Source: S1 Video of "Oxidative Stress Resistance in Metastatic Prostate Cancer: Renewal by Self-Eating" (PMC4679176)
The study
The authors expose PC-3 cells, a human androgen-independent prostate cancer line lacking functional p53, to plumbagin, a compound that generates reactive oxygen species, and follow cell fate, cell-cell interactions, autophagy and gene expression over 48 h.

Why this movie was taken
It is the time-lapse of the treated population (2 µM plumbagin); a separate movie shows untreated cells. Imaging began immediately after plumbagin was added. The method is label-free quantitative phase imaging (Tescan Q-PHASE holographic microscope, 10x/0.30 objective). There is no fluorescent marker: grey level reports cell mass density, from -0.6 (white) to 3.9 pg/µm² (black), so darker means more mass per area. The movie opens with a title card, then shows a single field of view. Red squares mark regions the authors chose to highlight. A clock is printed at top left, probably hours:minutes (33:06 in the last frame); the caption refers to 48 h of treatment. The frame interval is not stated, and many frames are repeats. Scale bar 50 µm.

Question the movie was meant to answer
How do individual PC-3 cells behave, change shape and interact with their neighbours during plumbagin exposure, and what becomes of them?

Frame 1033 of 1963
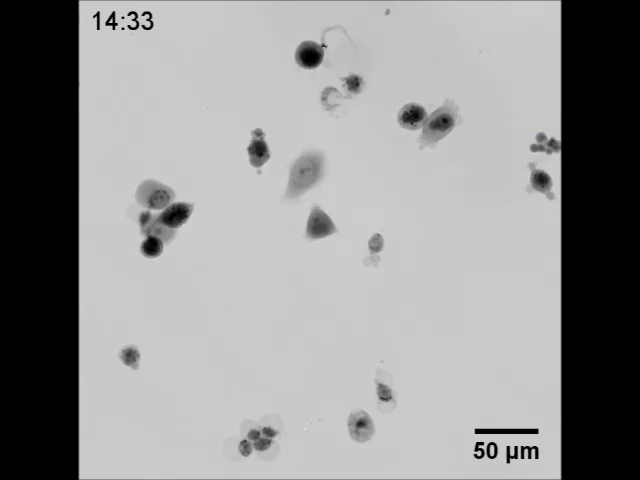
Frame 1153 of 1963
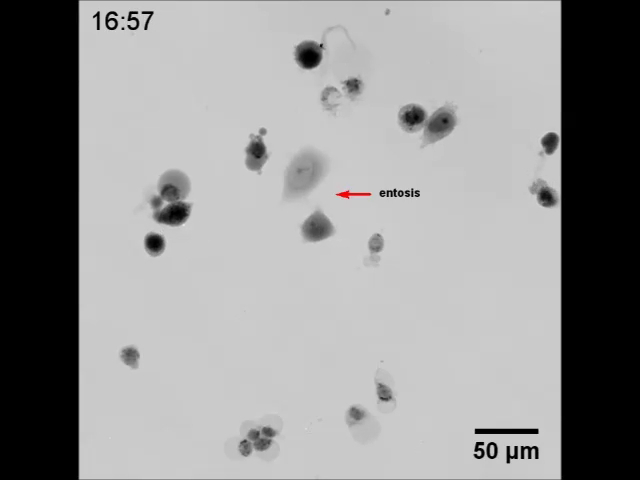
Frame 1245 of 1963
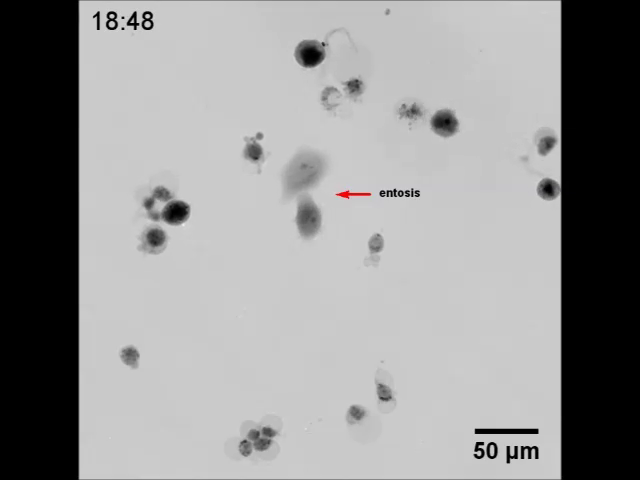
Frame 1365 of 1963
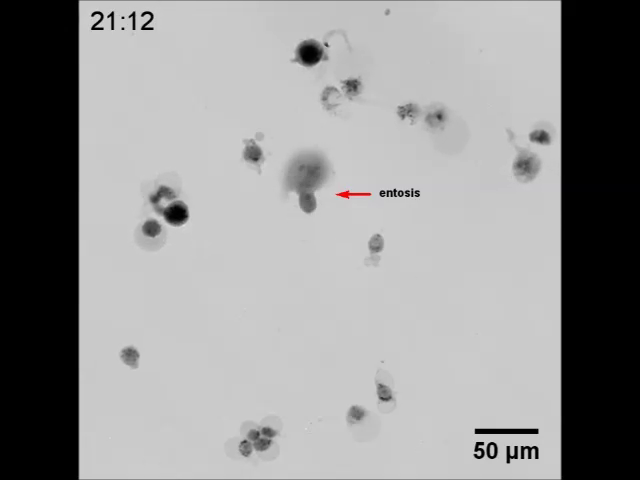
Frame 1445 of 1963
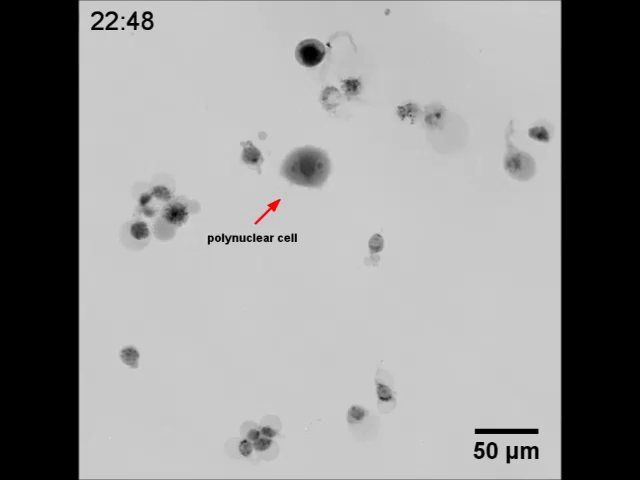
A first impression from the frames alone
A cell that pales and broadens for hours regains a dense, compact, sharp outline when its neighbour merges with it. From about 12:57 to 20:48 the spindle cell becomes pale and diffuse at the edge with no mass loss in my measurements, resembling the dilute phase that precedes lysis in other cells. It does not lyse. After the triangular cell enters, the joint body is dense and well bounded (21:54 to 23:03), and about 25:00 it can contract into a tight ball. Added mass alone should thicken it, but the smoother edge and later contraction suggest restored cortical tension. The merger may have supplied ATP, glutathione or an intact cortex, a form of rescue. Alternatively, the pale phase was ordinary thin spreading and was never a step toward death.

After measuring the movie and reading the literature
Pale cell looked merely flat; rescue not shown
One drug-treated cancer cell grew wide and pale for hours without losing material, merged with its neighbour, then balled up and burst; the immediate darkening was mostly added material, and nothing measured shows that the pale cell was dying or that the merger saved it.

Three decisive tests cannot be run here: cell height, an energy or redox sensor, and time-matched cells that turn pale under the drug and do not merge. The rescue idea is therefore untested. What can be measured does not support it.

In this one pair, the spindle cell widens from 817 to 1346 µm² between about 11 and 18 h while holding 790 pg, so it pales and its edge softens. The same code sees a drop from 1372 to 453 pg when the joint cell bursts, so real loss would have shown. 

The neighbour enters at 21.2-21.4 h. The joint mass, 1529 pg, equals the sum, 1542 pg, and the footprint, 1389 µm², is no smaller than the pale cell's. Corrected for mean density, edge steepness barely moves at first (0.165 to 0.177), so the immediate sharp outline is mostly added mass. True contraction follows over 3-4 h and ends in a ball at about 25.5 h. 

Was the pale cell failing? It lost no mass and threw out no clear bubbles. Among isolated outlines in the untreated movie, 6 of 21 are at least as pale, as soft-edged and as wide-rimmed. The paper's phase-contrast fields also show enlarged flat cells at 20-24 h of drug. Flat spreading is thus the simplest reading, although swelling is not excluded. 

Does recompaction need a merger? In the one comparable unmerged cell it did not: it went from 1545 to 543 µm² alone, gained a sharp edge and then lysed near 20 h. A second unmerged cell, less comparable because it kept a dense core, balled by 8.5 h and lysed by 27.5 h. Three other cells could not be tracked reliably and are not counted. 

Several findings go the other way. The unmerged pale cell was pale from the start, not made pale by the drug. The spindle cell's edge recovered only after the merger, and my boundary-free window shows a plateau, not shrinkage, before it. The joint cell was the last in the field to lyse. Bodies in S2 and S3 also shrink after contact, so contraction triggered by contact or entry remains open. But a cell must live to 21 h to merge here, and so long life may be selection. 

The source already plots this host's rise, fall and contraction with constant mass (Fig 4B,C) and reports about five extra hours of life. Phase imaging of other prostate lines describes rounding before one form of death. What I add is a correction, not a discovery: the observation is confirmed, the rescue reading is unsupported, and its cause is untested.

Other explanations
1. Rescue by merger (ATP, glutathione, intact cortex). For: edge recovers only after merging; joint cell outlasts every other cell in the field. Against: no sign the host was failing (0% mass loss, no blebs); 1 of 1 unmerged pale cell also recompacts; the joint cell still lyses; only cells alive at 21 h can merge (survivor bias). About 10%.
2. Contact or entry triggers contraction of the joint body, with no rescue. For: contraction follows entry here, in S2 and in S3 (3 of 3 bodies). Against: unmerged cells contract too; contact cannot be separated from drug time. About 25%, may coexist with the best reading.
3. Pale phase was oncotic swelling. For: drug context, height unknown, whole cell including nucleus dims. Against: constant mass, graded edge, no clear bleb, same look in 6 of 21 untreated outlines. About 12%.
4. Mitosis-like rounding of the joint cell. For: untreated dividing cells are similar dark balls. Against: nucleolus-like spots remain early and are visible at 29-31 h; no division. About 5%.
5. Focus or display artefact. Against: neighbours stay sharp, joint mass within 1% of the sum. Under 3%, except for the ball's mass dip.
Not mutually exclusive; they need not sum to 100%.

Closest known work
Nearest: PMC4679176 (source, opened): same pair, area and mass plotted, longer life claimed. Left as new: only the edge measure, the added-mass correction and the comparison with unmerged and untreated cells; these weaken the rescue idea.
PMC6994697 (opened by passages): phase imaging of dying DU-145, LNCaP and PNT1A cells; area loss and rounding precede one death mode, swelling with blebs precedes lysis, both end in a steep mass drop. Same readout, no mergers.
PMC4091095 (opened by passages): the invading cell uses RhoA/actin; no host recompaction in passages read.
Abstract only: PMC12524069 (stiff inner, soft host), PMC5505699 (mitotic entosis, adherent hosts), PMC6076230 (host fate after engulfment depends on p53), PMC6842230 (healthy cells aid damaged neighbours by mitochondrial transfer).

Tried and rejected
Volume: not measurable. Dating recompaction before merger from the whole mask: dropped, since the boundary-free window is flat. First S5 list included scale-bar and debris objects and is replaced by a check. Fixed-threshold tracking of three further unmerged cells jumped between touching neighbours (two cells) or lost its target (one), so they are not counted; top-cell values before about 10 h include a neighbour and are not used. Ball mass dip as real loss: rejected, partly reverses and is saturated. Lysis order was judged by eye on six frames, not by timing every cell.

